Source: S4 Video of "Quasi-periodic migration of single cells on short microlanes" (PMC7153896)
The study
The authors print stripe-shaped fibronectin lanes, surrounded by a cell-repellent PEG-coated surface, onto dishes. They film single MDA-MB-231 human breast cancer cells on lanes of different lengths and tip shapes, and compare cell movement and shape with a computer model (an extended Cellular Potts model).

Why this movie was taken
It shows the actin distribution in one live cell on a lane 170 µm long (the standard lane width is 20 µm; the paper's matching figure uses rounded tips). The cell was transfected with LifeAct-GFP mRNA, which labels filamentous actin (green); the nucleus is stained with Hoechst 33342 (blue). No drug treatment is mentioned. Single panel; the lane itself is not labelled in the frames shown. 216 frames; no clock or scale bar is visible. The frame interval is not stated for this movie: the methods give 10 min by default and 20 s to 1 min for actin imaging at pattern interfaces, so it is uncertain.

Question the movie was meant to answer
How do the position, shape and actin distribution of a single cell confined to a microlane change over time?

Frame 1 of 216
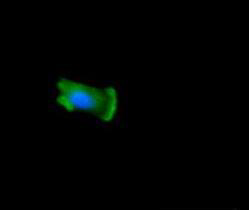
This is a single MDA-MB-231 breast cancer cell held on a fibronectin stripe: integrins can grip the stripe, but the surrounding PEG gives them almost nothing to hold. In migrating cells generally, Rac and Arp2/3 drive branched actin assembly that pushes a flat lamellipodium forward, adhesions anchor it, and myosin II contraction pulls the nucleus and rear along. A lane leaves essentially two directions for protrusion, and its ends test what happens when a front runs out of adhesive ground: whether it stalls, loses its actin, and lets the opposite end take over. LifeAct reports where filamentous actin is concentrated, and Hoechst shows how the cell body follows.

The cell already looks polarized. F-actin is concentrated in a continuous, gently curved band along one broad edge, as expected for a lamellipodium, with a dimmer zone between it and the nucleus. The nucleus sits nearer the opposite end, which is split into two lobes that also hold F-actin, either a retracting tail or a competing protrusion. The sides curve inward between the ends, consistent with cortical tension between anchored corners. The broad edge is probably the front, but one frame cannot show movement, and the unlabelled lane hides how near its tip lies.

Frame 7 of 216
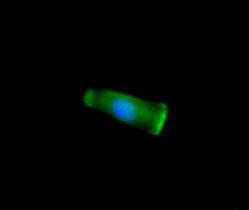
The cell migrates persistently toward its broad F-actin edge, confirming this as the front. The lamellipodium advances in every frame and keeps its actin band, so assembly and new adhesion there probably outpace retraction.

The opposite end behaves differently. Its two lobes merge, and through frame 4 it extends backward, stretching the cell while the nucleus creeps forward. The first note's ambiguous lobes were therefore a competing protrusion, at least in part. It then narrows to a thin tail in frame 5 and pulls in by frame 6, while the nucleus moves forward much faster. Probably tension across the stretched cell, with myosin II contraction, broke the weaker rear adhesions. LifeAct looks brighter throughout the shortened cell, which may partly reflect thickness. By frame 7 the rear has extended again as a small rounded pad, so it can still protrude.

The front flares wider than the cell body. If the body, rather than this flare, fills the 20 µm lane, the front advances roughly 7–8 µm per frame. That would be about 45 µm per hour at 10 min per frame but over 400 µm per hour at 1 min, which strongly favours the 10 min interval.

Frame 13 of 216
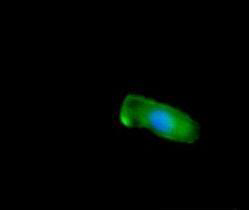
The cell is losing its front and building a new one at the former rear, so its polarity appears to be reversing. At first the front keeps advancing while the rear snaps in (frame 8), leaving F-actin concentrated at one rear corner, then sends out two small lobes that do not last. In frame 10 the front's actin band shrinks toward one corner, and by frame 11 it is gone, leaving a ragged edge. A weak rim returns briefly in frame 12, then the front pulls back slightly. Meanwhile the rear broadens into a flat pad with an F-actin rim.

The slowing, narrowing front has probably reached the lane's rounded tip, where new adhesions cannot form on PEG, although spontaneous repolarization remains possible because the lane is unseen. Losing the dominant lamellipodium may free actin regulators or relieve membrane tension, letting the rear protrusion persist. The nucleus still creeps toward the old front, so actin polarity is switching before the cell body turns back.

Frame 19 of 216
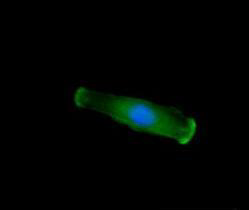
The cell completes the reversal, but its new polarity is soon contested and it ends up pulled between two opposed protrusions. Through frame 16 it moves as one unit: the new lamellipodium gathers F-actin into a thick band and advances, while the old front rounds off, tapers and retracts, and the nucleus now follows the new direction. This supports the earlier reading that actin polarity switched before the cell body turned.

The retracted end then restarts. A compact F-actin patch appears there in frame 16, and by frame 17 it has spread into a rimmed lobe that widens and advances over recently vacated, presumably still adhesive ground. Meanwhile the opposite front keeps advancing but narrows and its band dims, as if the two ends were competing for a limited supply of actin or its activators. Neither end lets go, so the cell lengthens by more than half, and the nucleus stalls and then edges back slightly, consistent with nearly balanced traction.

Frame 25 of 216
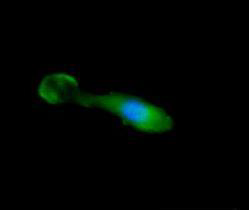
The tug-of-war ends in favour of the narrow front, so the cell resumes the direction of its earlier reversal. The restarted end spreads slightly further but loses its thick F-actin band by frame 21. Weak rims flicker there until frame 24, then it rounds up and pulls in. Meanwhile the winning front advances steadily, first as a small pad, then from frame 23 as a widening fan rimmed with F-actin. Its expansion follows the rival's decline, consistent with competition for actin regulators, though release of tension could also contribute.

The nucleus barely moves until frame 22, while the cell lengthens and the stretch behind the fan thins to a neck; it turns toward the fan only as the rear fails. Probably the pad's adhesions bear the load, and rear detachment with myosin contraction lets the body follow. Stronger LifeAct signal around the nucleus in frame 25 may largely reflect the shortening body thickening, not new filaments.

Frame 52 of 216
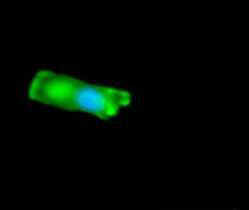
The cell now shuttles along the lane, reversing by the same sequence each time: one front fades, and the rear becomes the new lamellipodium. The body first catches up with the fan, shortening to a compact, brighter cell with a small F-actin-rich tail (frame 29). Thickening probably adds to that brightness, but the summed LifeAct signal is also about twice that of the equally short cell in frames 1–7. It stays high when the cell lengthens again, so the probe has probably accumulated from its mRNA. By frame 34 the tail end has become a broad front with a thick F-actin band, although the nucleus has hardly moved, so actin again repolarizes before the body follows. The cell then runs back, drawing its rear into a thin tail by frame 43. By frame 47 the tail end has re-expanded into a rimmed lobe while the other edge is ragged and dim, and the cell travels back again.

In frame 52 the front lies almost where it stopped around frames 29–34, supporting a lane tip there. The opposite turning point repeats too: the front stops in frame 43 at the place it reached in frames 12 and 23, probably the other tip. The two actin-rich rear lobes may be retraction remnants or the seeds of the next front.

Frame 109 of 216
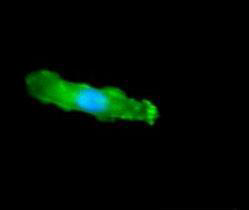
The cell makes one ordinary round trip, then becomes a longer cell that holds both ends of the lane, so its direction depends on which end lets go. The frame-52 rear lobes give way to a thick-banded front by frame 60. It reaches the far limit by frame 66 as the old front thins to a retraction fibre. That end then rebuilds a front and carries the cell back by frame 76.

From frame 78 the far end re-extends to its limit without the near end releasing. The cell spans most of the lane in frames 84–89, and the nucleus stalls between the two pulls. An F-actin streak beside the nucleus, probably a contractile bundle, brightens by frame 88. The near end then collapses to a bright-tipped stub by frame 94, regains its limit by frame 101, and the cell covers virtually the whole lane in frame 102. The opposite end shrinks to a thin tail by frame 106, the nucleus follows the surviving front, and by frame 109 the tail carries a new F-actin band, probably the next competing protrusion. In other MDA-MB-231 work on lanes, states with both ends oscillating are known, and long-lasting back protrusions make reversal more likely [PMC11062138].

The two stopping places lie about eight body widths apart, close to the lane's 170:20 proportions, so both are probably tips. Small lobes beside the nucleus may be ruffles that fail to grip PEG.

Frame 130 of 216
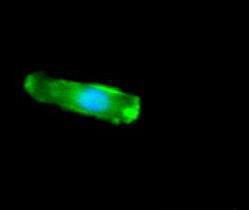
The cell makes a round trip between the two presumed tips and ends almost where it was in frame 109, so the reversal programme is intact. The F-actin band on the old tail was indeed the next front. It stretches the cell nearly to full lane length by frame 113, then stalls at its usual limit while the opposite end lets go and pulls in far more than the front gains, with the nucleus following. Protrusion thus stretches the cell, and rear release moves the body.

Both retracting ends form a compact F-actin knob (frames 116–119, then 127–130), probably network compacted by myosin contraction as adhesions fail, though local thickness would also brighten it. The first knob gives way to a broad rimmed front by frame 123, which reaches its limit by frame 127. In frame 130 a thin rim already lies beyond the second knob, so the retracted end may be preparing the next reversal. The F-actin streak beside the nucleus is probably a contractile bundle, as suggested in frame 88.

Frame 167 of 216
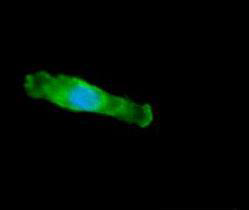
The cell makes another round trip between its two usual limits, and in frame 167 it is starting back from the frame-130 side. The rim beyond the frame-130 knob was the next front: it reaches the far limit by frame 138 as the rear pulls in.

The trailing end then re-expands and stretches the cell nearly to full lane length by frames 149–150. The far end gives way first, shrinking to a ragged F-actin cluster in frame 151 just as the new protrusion reaches the opposite limit. One frame later that protrusion also snaps in, and the cell holds a compact F-actin knob at each end (frame 152). This near-simultaneous loss is hard to explain by winner-takes-all competition alone; probably myosin contraction under high stretch overloaded both sets of adhesions. Only the later-collapsing end reopens as a broad front by frame 155. The other keeps retracting and the nucleus follows the new front, so re-growing after collapse can also set direction.

By frame 164 the remaining knob has become a rimmed lobe, which extends by frame 167 as the nucleus only begins to turn. LifeAct is concentrated when the cell is short (frames 139–141 and 161–162) and dims on stretching, while its summed signal changes less, supporting thickness as part of that signal.

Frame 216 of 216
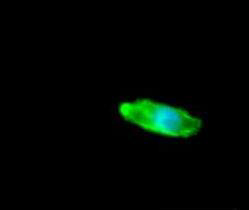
The cell completes another round trip, then swaps ends again and crosses back to finish compact near the far tip. The frame-167 lobe succeeds: it reaches the far limit by frame 173 as the rear snaps in with a bright F-actin knob, and the body shortens to about half the lane. By frame 183 that knob has given way to a small lobe. It becomes the new front, the opposite end condenses into a knob, and the cell reaches its near limit by frame 192.

The nucleus then dwells there until about frame 199. In frame 198 a thin rim surrounds the rear knob while the old front narrows but still holds. By frame 201 the knob has dispersed into a rimmed pad, and the old front has snapped in as a new knob. Protrusion thus restarted before the rear let go. The pad falters in frames 202–204, then fans out, and the body follows fastest through frames 207–211 as the rear releases.

The trailing knob persists to the end, loosening only briefly in frame 211. That is about as long as the knob before it lasted, so it may be a myosin-compacted rear cap that has not yet reopened. The front turns ragged in frame 210, touches its usual limit in frame 211, pulls back with a small knob, then is broad but weakly rimmed in frame 216. It is probably stalling, but no reversal is visible yet.

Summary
A single cell shuttles along its lane by swapping which end carries the dominant F-actin lamellipodium. Protrusion at one end stretches the cell; release of the other, probably aided by myosin contraction, lets the nucleus follow. The first front fades in frames 10–13 while the old rear builds a new one. A tug-of-war follows (frames 16–25), won by the narrower front. The nucleus turns back near the far side in frames 13, 45, 68, 96, 120, 142 and 181, and near the other side in frames 31, 57, 77, 109, 130, 162 and 197. It starts out compact, is longest around frames 82–106, when both ends often hold and it covers virtually the whole lane (frame 102), and is compact again after about frame 175. It ends near the presumed far tip, with a probably stalling front and an F-actin rear knob. If the two limits span the 170 µm lane, the nucleus typically moves about 4 µm per frame. That favours the 10 min interval, although it is not stated, and the movie would then last 36 h.

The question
The movie answers this clearly for position and shape and partly for actin. The cell oscillates between two limits that repeat closely, lengthening when both ends protrude (frames 19, 102, 149) and shortening when one releases (frames 29, 115, 173). F-actin forms a broad band at an advancing edge (frames 1, 34), fades there when the front stalls (frames 10–13), and reappears at the opposite end, often before the nucleus turns (frames 13, 34). Retracting ends often hold compact F-actin knobs (frames 115–119, 201–216). The unlabelled lane makes tip contact an inference, though the limits lie about eight body widths apart, as a 170 by 20 µm lane predicts. In the paper's companion movie, one cell on an outlined 170 µm lane, filmed without LifeAct, also shuttles between the ends. Neither cell shows whether actin redistribution causes reversal.

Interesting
1. The nucleus turns at the same side about every 20–39 frames. This could reflect lane transit plus dwell time, or an internal polarity rhythm. The recurrence is clear, its cause unknown. In other work on lanes, long-lasting back protrusions make reversal more likely [PMC11062138], and in neutrophils membrane tension limits secondary fronts [PMC4900667]. Test whether the interval scales with lane length across many cells.

2. F-actin knobs form at retracting ends, and most later reopen as a new front (frames 119–123, 152–155, 181–183, 198–201); the last had not by the end. They may be myosin-compacted actin or simply thicker cytoplasm. I am moderately sure they are real concentrations. Image LifeAct with a volume marker and tagged myosin light chain, then inhibit ROCK.

3. Both ends collapse within a frame of each other (151–152), after a long stretched period. High tension may have overloaded both adhesion sites. Summed LifeAct signal is about three times its starting value by frames 115–120 and later falls by more than a third, so thickness alone cannot explain it; probe accumulation followed by decay or bleaching could. Cell length also rises and then falls, peaking slightly earlier, but this does not show that the probe caused it. In mesenchymal stem cells, high LifeAct expression alters actin and impairs migration [PMC6397297]. Use paxillin imaging with traction measurement, and compare cells across LifeAct doses with unlabelled cells.

